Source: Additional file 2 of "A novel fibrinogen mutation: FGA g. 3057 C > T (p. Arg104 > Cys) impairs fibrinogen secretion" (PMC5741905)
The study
The authors characterise a heterozygous FGA mutation (Aα Arg104 > Cys, in the coiled-coil region of fibrinogen) found in an 11-year-old girl and her father. They use sequencing, mass spectrometry and tests of fibrin formation, structure and breakdown.

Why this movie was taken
It is one of three thrombodynamics recordings (control, father, proband); this one is the father's plasma. Plasma without cells is put in contact with tissue factor immobilised on a plastic surface; the bulk plasma contains no tissue factor. Clotting is followed by light scattering (greyscale, no fluorescent label) in a Thrombodynamics Analyser System. There is a single panel. The parts of the chamber are not labelled in the frames. The methods state imaging every 15 s over 30 min, but the file has 301 frames, so the time per frame is unsure. No clock or scale bar is printed.

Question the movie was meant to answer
In plasma carrying this variant, where and when does a clot appear, and how do its extent and brightness change with time?

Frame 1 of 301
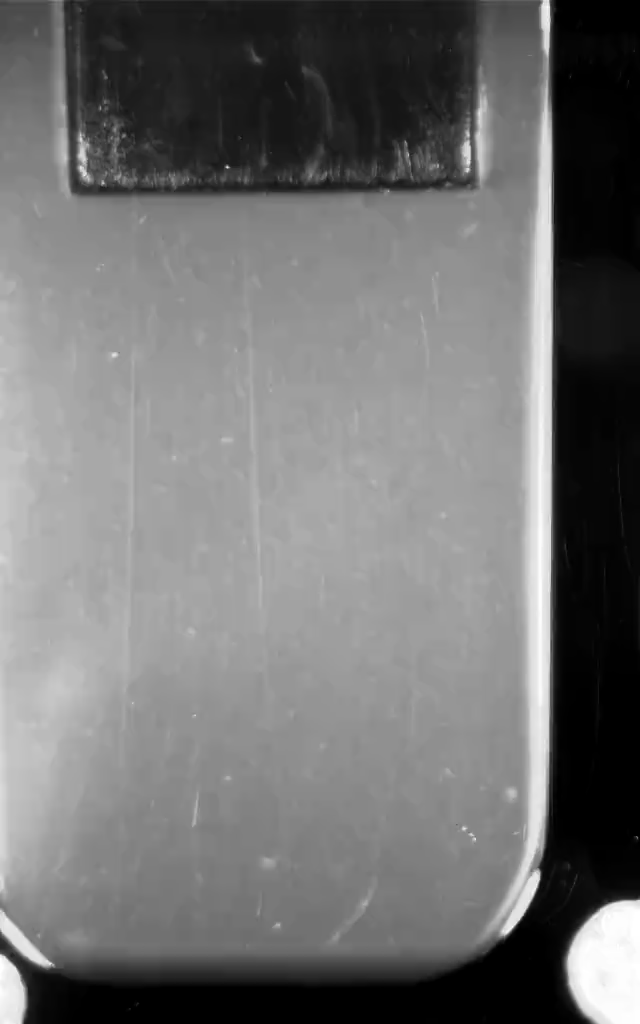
The chamber holds the father's cell-free plasma, a solution of soluble fibrinogen and inactive clotting factors. The dark rectangular insert dipping into it is probably the plastic activator, with tissue factor on its end face, although the frames do not label it.

In normal plasma, surface tissue factor binds factor VIIa and activates factors X and IX, producing the first thrombin near that face. Thrombin then sustains its own production through factors V, VIII and XI, so clotting can spread into plasma that has no tissue factor, while antithrombin and other inhibitors restrain it. Thrombin cuts fibrinopeptides from fibrinogen, and the resulting monomers assemble into fibres that scatter far more light than dissolved fibrinogen.

The father is heterozygous, so his plasma probably mixes normal and Aα Arg104Cys chains. The coiled-coil change leaves the thrombin cleavage site intact, but the extra cysteine could disturb fibre assembly. The movie tests when and how far fibrin spreads, and how strongly it scatters, which depends on fibre thickness and density as well as fibrin amount.

For now the plasma appears unclotted: no bright fibrin layer borders the insert's end, and the bulk gives only diffuse background scatter. The hazy brightness along one side needs later frames before it could be called clot, as uneven illumination would also explain it.

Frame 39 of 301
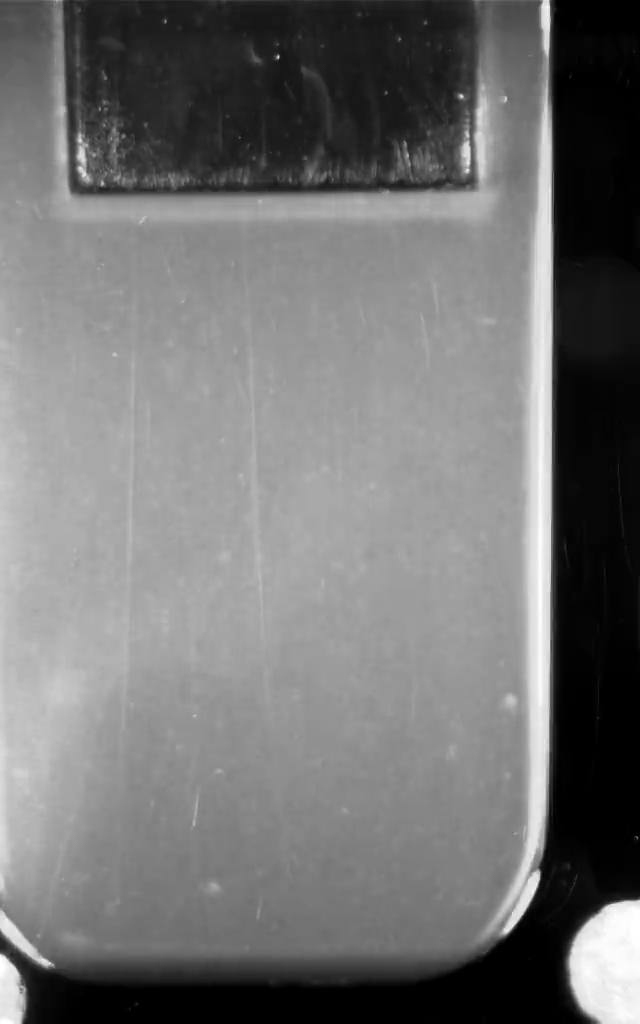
Thrombin is now converting fibrinogen to fibrin at the insert's end face, confirming it as the activator. After a lag with no clot visible through about frame 7, a faint layer borders the face by frame 14 and is a distinct, fairly even band by frame 20. The lag probably reflects the time needed to build up factor Xa and thrombin. Its length in minutes is uncertain.

Fibrin also forms along both flanks of the insert, from about frame 14 on one side and by about frame 30 on the other. It appears well up the flanks rather than only creeping round the corners, so the sides probably carry tissue factor too. The front at the face keeps moving outward but advances about a quarter less per frame after frame 26, which would fit inhibitors limiting the first factors diffusing from tissue factor.

A speck drifting down beside one flank slows and stops by about frame 38, just as the flank's fibrin reaches it, so the network probably traps it. The bulk plasma remains liquid: other specks still drift, and no separate clots appear. The side haze has not spread, favouring uneven illumination. The variant thus permits polymerisation. The band scatters only modestly more than the already bright plasma, perhaps because its fibres are thin or sparse, but judging that needs the control.

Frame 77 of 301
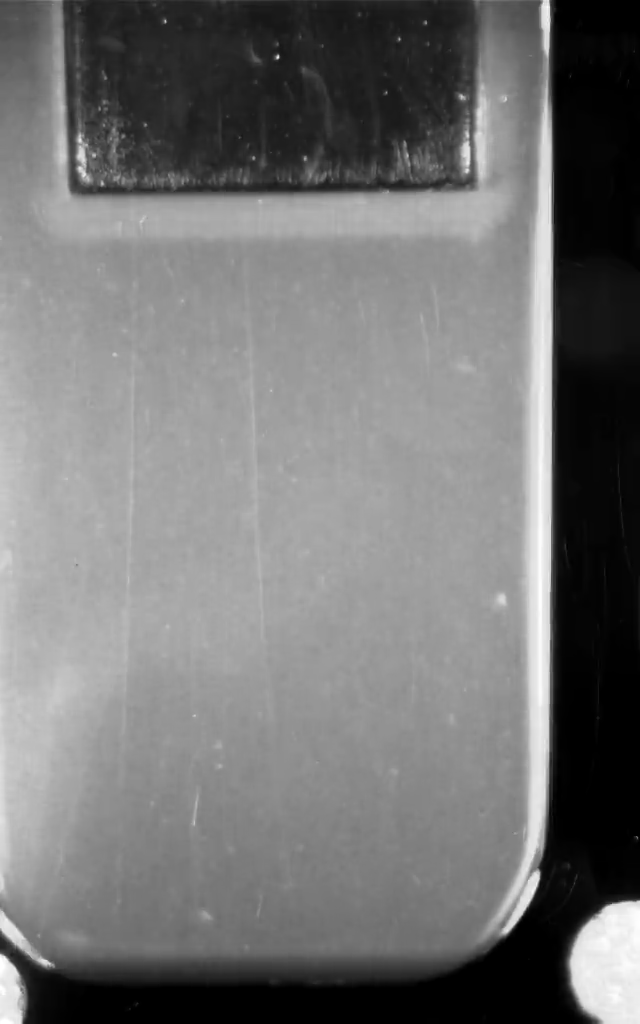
Fibrin formation keeps moving outward into plasma that contains no tissue factor. The clot on the activator face thickens by roughly two-thirds and its front stays flat and sharp, while the fibrin on both flanks also widens. The front slows through the interval and advances about a fifth less per frame than just before it, but growth clearly continues. This weakens any idea that growth was about to stop after frame 26.

Growth at this distance is probably sustained by thrombin made near the front, through factor XI, IXa–VIIIa and Xa–Va feedback, against antithrombin and other inhibitors. Diffusion of factors made at the face could still contribute; in other work on this assay, factor IXa is thought to diffuse far because it is inhibited slowly (PMC12758956). The front's shape cannot separate the two.

The band gains extent much more than brightness, so new fibrin is being added at the edge without much visible densification behind it. The plasma beyond is still liquid: one speck near the wall drifts toward the activator level while another drifts away from it, and no separate clots appear.

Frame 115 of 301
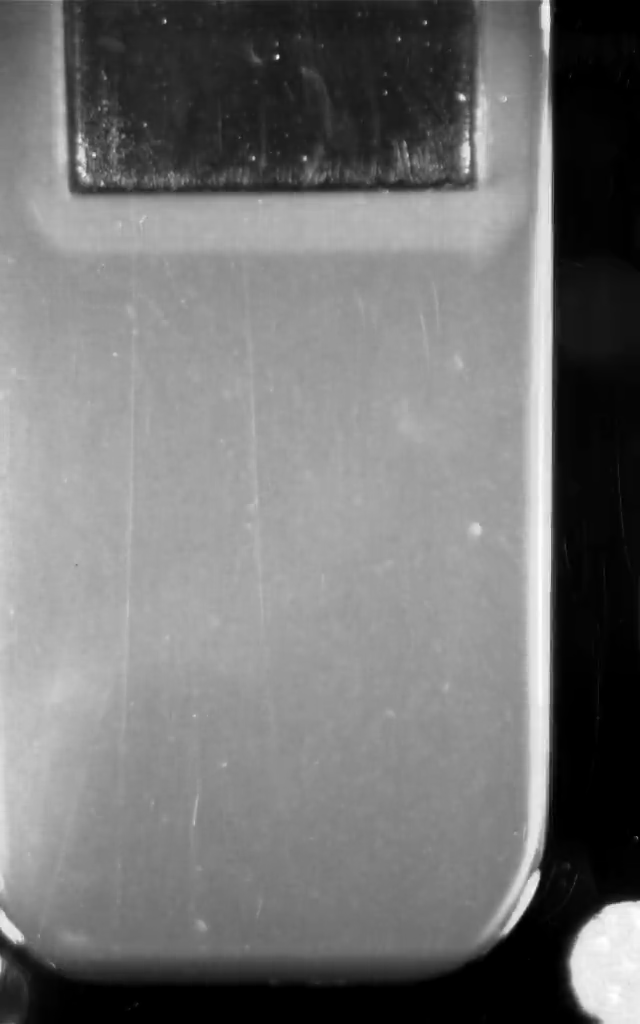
The clot is still growing but more slowly: its layer on the activator face thickens by about a third, and its front advances about a fifth less per frame than over the previous interval. The front stays flat, so thrombin must still outpace its inhibitors at the edge, if by a shrinking margin. Slowing could mean weaker factor XI, IXa–VIIIa and Xa–Va feedback far from tissue factor, or declining diffusion of activated factors from the face; light scatter reports fibrin, not thrombin, so it cannot say which. Fibrin on the flanks also widens toward the chamber wall.

The clot already formed hardly brightens, suggesting that its fibre network changes little once laid down, and there is no sign of lysis.

The bulk plasma is still fluid, as a bright speck near the wall keeps drifting toward the activator level. A faint hazy patch emerges ahead of the front from about frame 85 to 90, enlarges several-fold by the end of the interval and drifts slightly while it does so. New scatter appearing in previously clear plasma favours an early separate clot, but an aggregate coming into focus is equally possible at this stage.

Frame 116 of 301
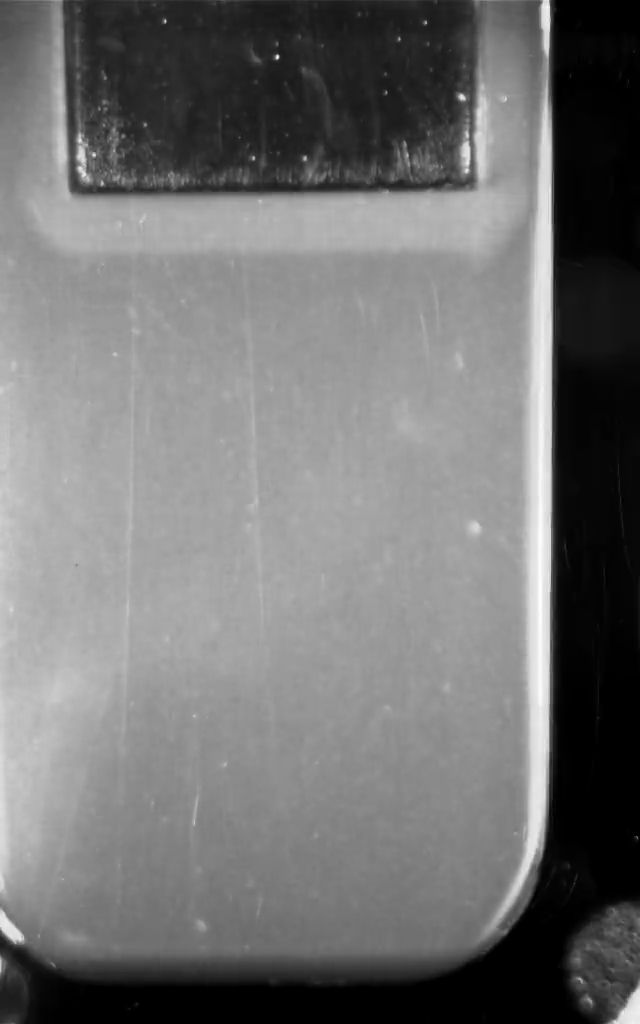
The clot did not visibly change in this single-frame step. Its flat front stays at the same distance from the activator face, and the fibrin behind it scatters as before, as expected for a front that was already advancing only gradually. Thrombin may still be adding fibrin at the edge, but one frame is too short to show it.

The sudden dimming of the round body outside the chamber, together with the bright sliver on the nearby chamber corner, is probably an optical change such as a shifting bubble or reflection. It is not fibrin forming or lysing, because it lies outside the plasma and happens within one frame, while the clot keeps its brightness.

The bulk plasma apparently remains fluid, since a speck near the wall shifts slightly. The hazy patch ahead of the front neither expands nor brightens, so its identity as an early separate clot or an aggregate remains open.

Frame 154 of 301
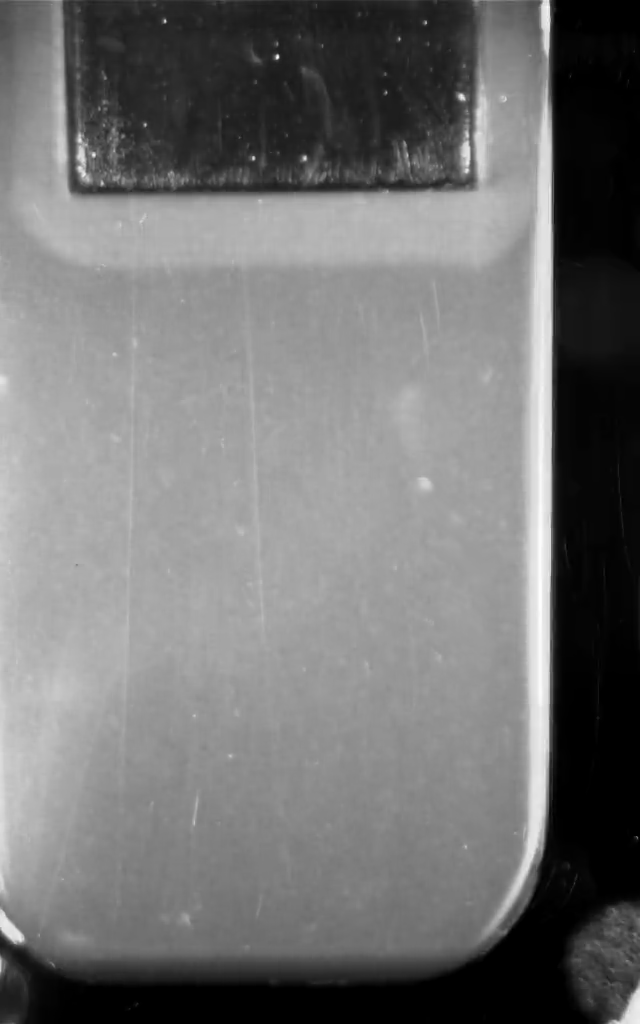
Thrombin is still turning fibrinogen into fibrin at the clot's edge, with only mild further slowing. The layer on the activator face thickens by about a fifth, a front advance only slightly smaller than over the previous comparable interval. The flat, continuous front fits thrombin production still exceeding inhibition there, whether through local feedback or factors diffusing from the face. Fibrin also spreads sideways, nearly reaching the chamber wall beside the activator.

The clot stands out slightly more from the plasma, but extent still changes more than scatter, and no lysis is visible.

The bulk plasma remains fluid: one bright speck drifts inward and toward the activator while another moves toward the wall, suggesting slow circulation. The hazy patch lengthens and becomes more distinct, covering over half as much area again and scattering more strongly. This gain makes a small separate clot the more likely reading, with flow drawing it out; stretching or reorienting an aggregate alone should not keep adding scatter, though a change of focus could.

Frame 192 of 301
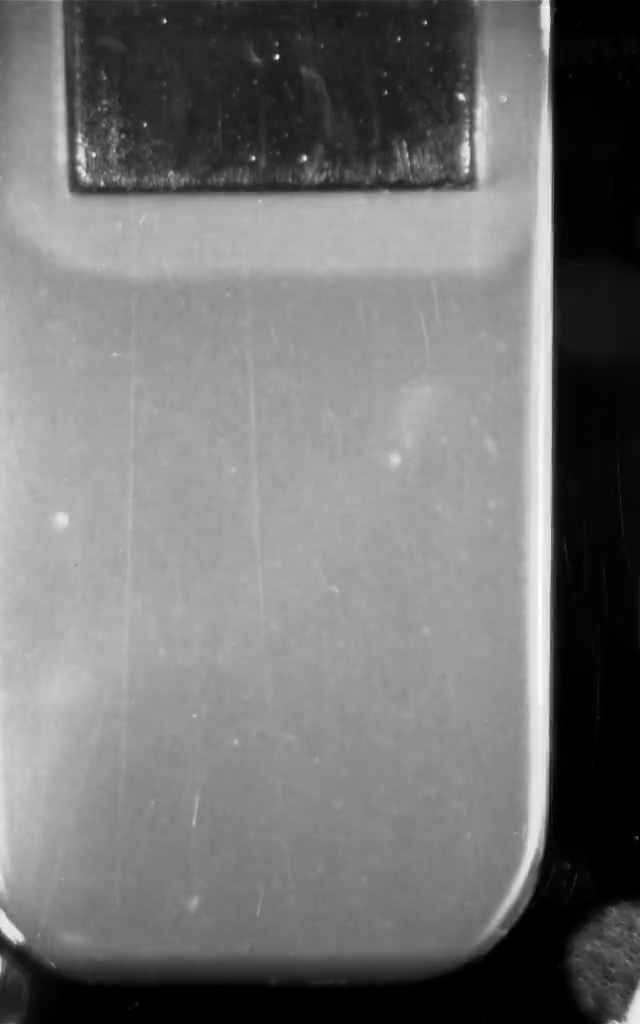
Thrombin is still extending the fibrin network, but the front advances about a quarter less per frame than in the previous interval. The layer on the activator face thickens by roughly a seventh behind a flat front, and fibrin now reaches the chamber wall on one side and spreads further around the opposite corner. This slow, persistent advance suggests that thrombin formation still exceeds inhibition at the edge by a smaller margin, whether sustained locally or by factors diffusing from the face. The older clot hardly brightens and shows no lysis, so scatter again reports added extent more than densification.

The bulk plasma remains fluid: one bright speck drifts away from the activator, slowing as it goes. Another moves inward and toward the activator, then stops beside the hazy patch by about frame 190. The patch tilts, its lower end lying at that speck, while the area of strong scatter within it more than doubles. This continuing gain favours a growing separate clot, whose fibrin may have caught the speck, over a loose aggregate merely turned by flow. Attachment of the speck to the chamber wall remains possible.

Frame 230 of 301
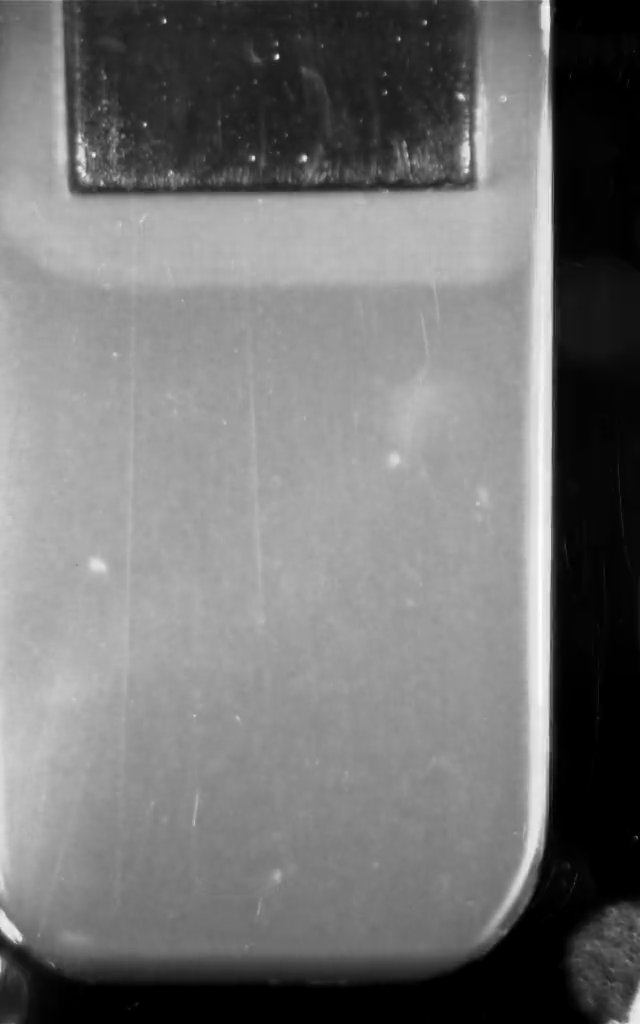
Thrombin is still adding fibrin at the clot's edge, with no further slowing. The layer on the activator face thickens by about an eighth, again behind a flat, continuous front, and fibrin advances along the plasma beside both corners. A nearly constant rate this far from tissue factor fits local thrombin feedback outpacing inhibitors, though scatter cannot exclude factors diffusing from the face. The older clot keeps its brightness, so there is no sign of densification or lysis.

The bulk plasma is still liquid and circulating. One bright speck curves inward as its movement away from the activator fades, while another near the chamber floor speeds up inward.

The speck beside the hazy patch, however, stays fixed, and the patch becomes broader and somewhat brighter. Local fibrin is probably holding the speck at the edge of a small separate clot, although a speck stuck to the chamber wall would look similar.

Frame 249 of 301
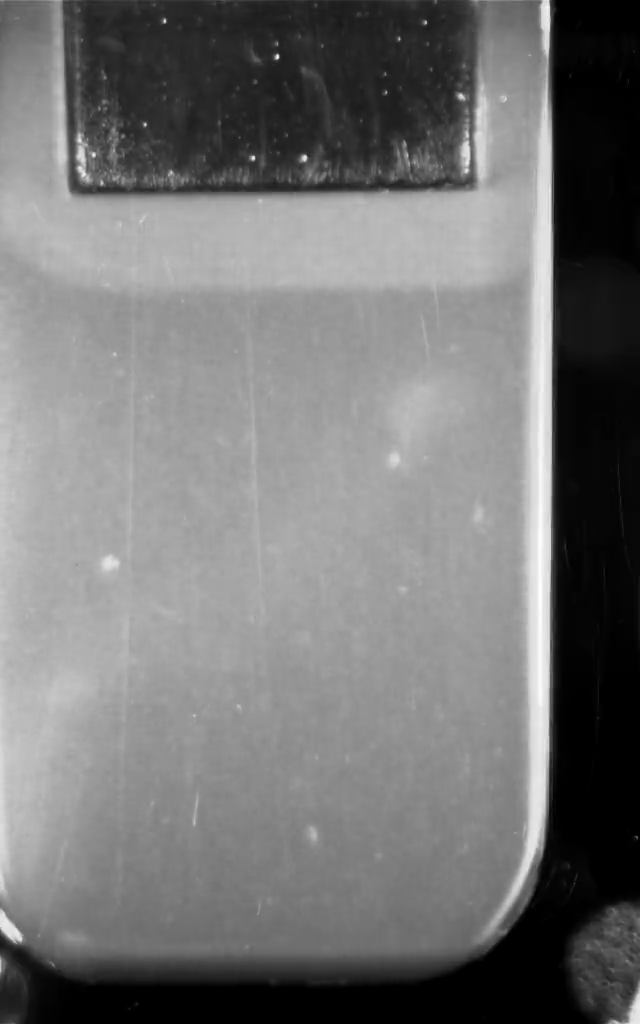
Thrombin continues to build fibrin at the clot's edge, but over this shorter interval the layer on the activator face thickens only by about a twentieth. Per frame, that is similar to the previous rate or somewhat slower, a difference too small over so short a time to show that inhibitors are gaining on thrombin. The front remains flat and continuous, and the fibrin behind it neither brightens nor dims appreciably, so there is no sign of a denser network or of lysis.

Most of the bulk plasma is still liquid: the speck near the floor crosses the midline and curves toward the activator, another drifts inward, and one beside the wall moves away from the activator. The speck at the hazy patch stays still while these others move, so general loss of flow does not explain its arrest. Local fibrin or attachment to the chamber wall could hold it. The patch expands by about a tenth in area, and its strongly scattering part by about a fifth, as expected of a separate clot still growing at its edge.

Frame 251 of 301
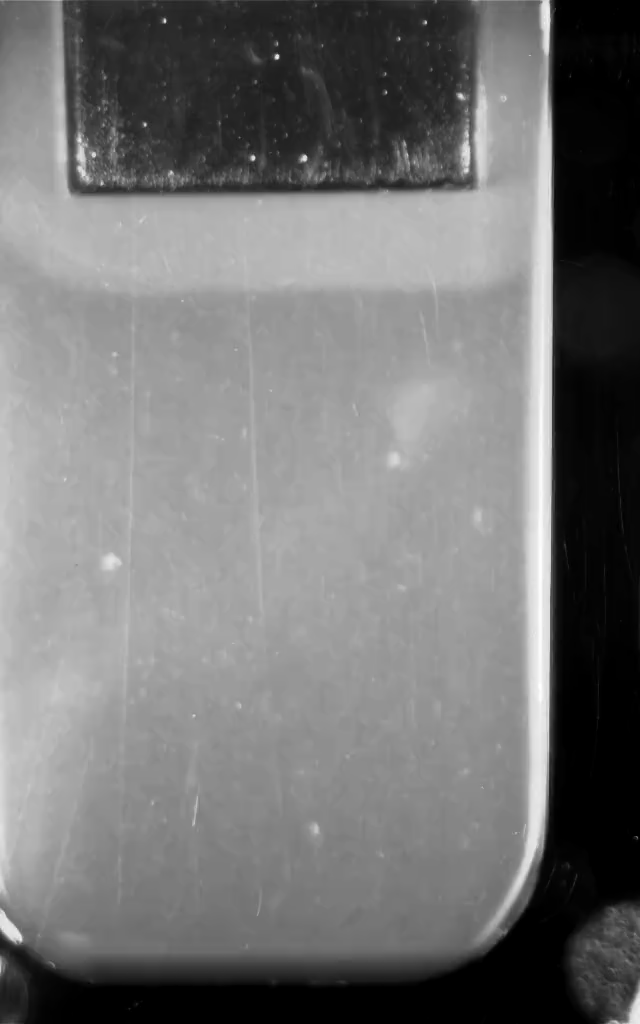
The clot does not measurably change over these two frames. Its flat front stays at essentially the same distance from the activator face, and the fibrin behind it scatters as before. At the recent slow pace, thrombin could add only a sliver of new fibrin in so short a time, so this is not evidence that growth has stopped.

The bulk plasma is still liquid at least near the chamber floor, where a bright speck edges toward the activator, while the speck at the hazy patch remains fixed. The patch looks more sharply bounded and fine texture appears through the plasma, but detail sharpens at the same moment on the body outside the chamber, so this is probably an image refresh rather than sudden fibrin polymerisation. The sharper edge therefore adds nothing for or against the patch being a separate clot; that reading rests on its gradual enlargement.

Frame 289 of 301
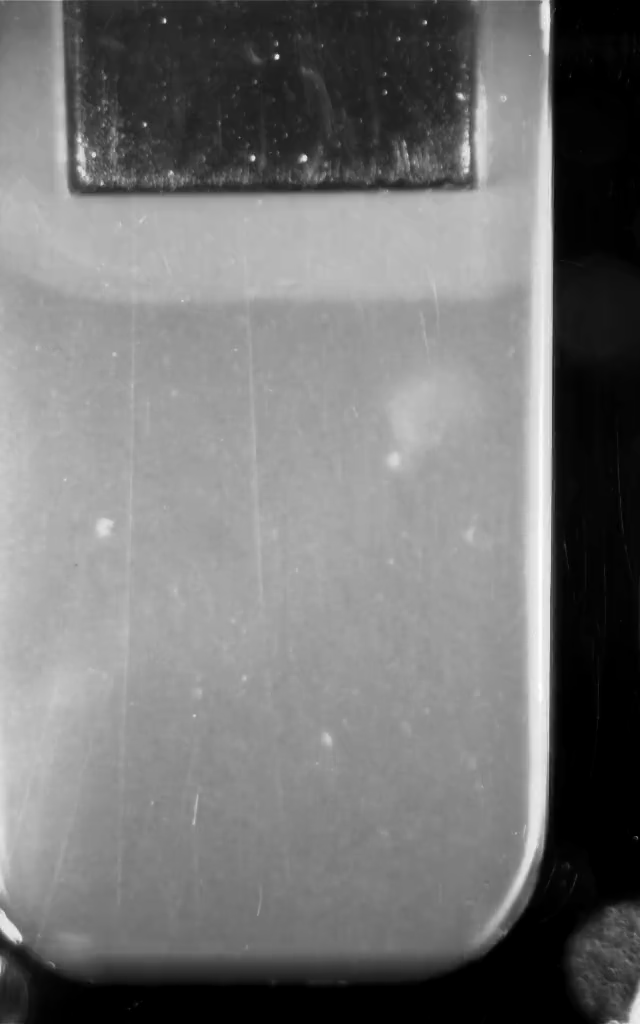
Thrombin is still extending fibrin from the activator. The layer on its end face thickens by roughly a tenth behind a flat, continuous front, with an advance close to that in the comparable interval before frame 230. Inhibition has therefore gained little further on thrombin at the edge, and growth has not stopped. No lysis is visible, but the compressed film repeats the inner clot unchanged here, so it cannot report slow densification.

The hazy patch gradually changes from a wedge to a broader, rounder area while its attached speck stays fixed. It gains scatter mainly in a ring around its edge, and its strongly scattering part grows by about two-fifths. Growth outward from a fixed centre is what a separate fibrin clot should do and is hard to explain by an aggregate unfolding. In other thrombodynamics work, such clots form away from the activator and can be seeded by contact-pathway-activating microparticles with factors IXa and XIa (PMC3909194); the seed here is unknown.

Both floor corners of the chamber also begin to brighten faintly, possibly early fibrin there. Most bulk plasma is still liquid: two specks drift toward the activator and one near the wall moves away, so fibrin has not gelled the chamber.

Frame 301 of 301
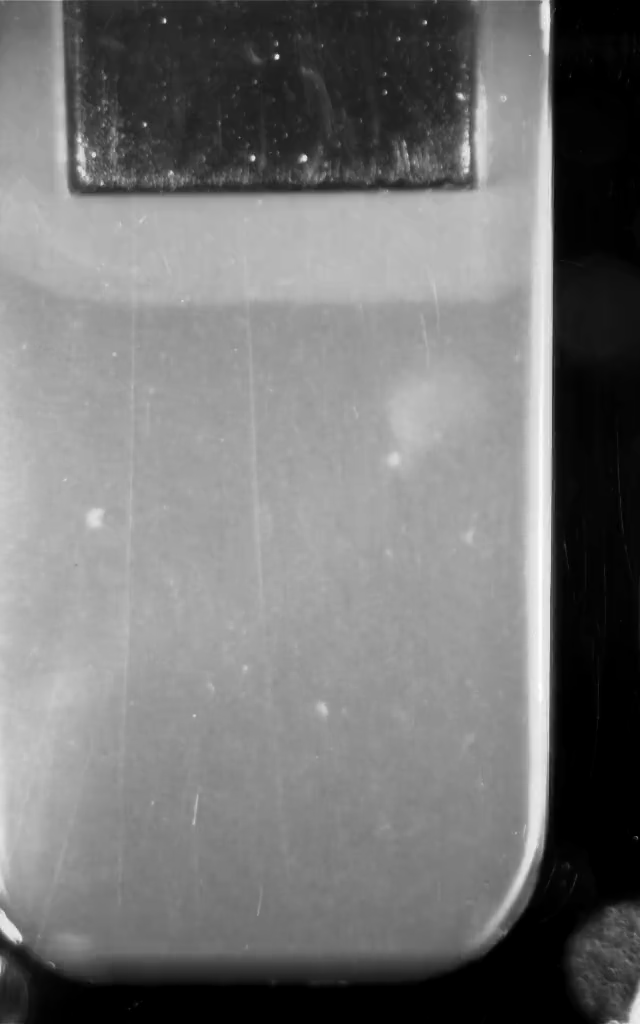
Thrombin is probably still adding fibrin at the clot's edge as the recording ends: the layer on the activator face thickens by only about two percent, but over so few frames that is close to the recent pace or slightly below it. The front stays flat and continuous, and growth reaches no clear plateau, so inhibitors may be slowing the spread but have not visibly stopped it. No lysis is visible, although the film repeats the inner clot too exactly to show small changes in its scatter.

The hazy patch and its attached speck hold their position, and the patch enlarges by only a few percent, in keeping with slow growth of a separate clot. The faint brightening at both floor corners increases a little. Most of the bulk plasma is still liquid, since two bright specks drift toward the activator, one of them also edging toward the wall.

In this movie, then, the variant allows a lag, early rapid growth and slower sustained spread from tissue factor, with a separate clot probably arising in the bulk. Whether its rate or fibrin scatter is abnormal requires the control recording.

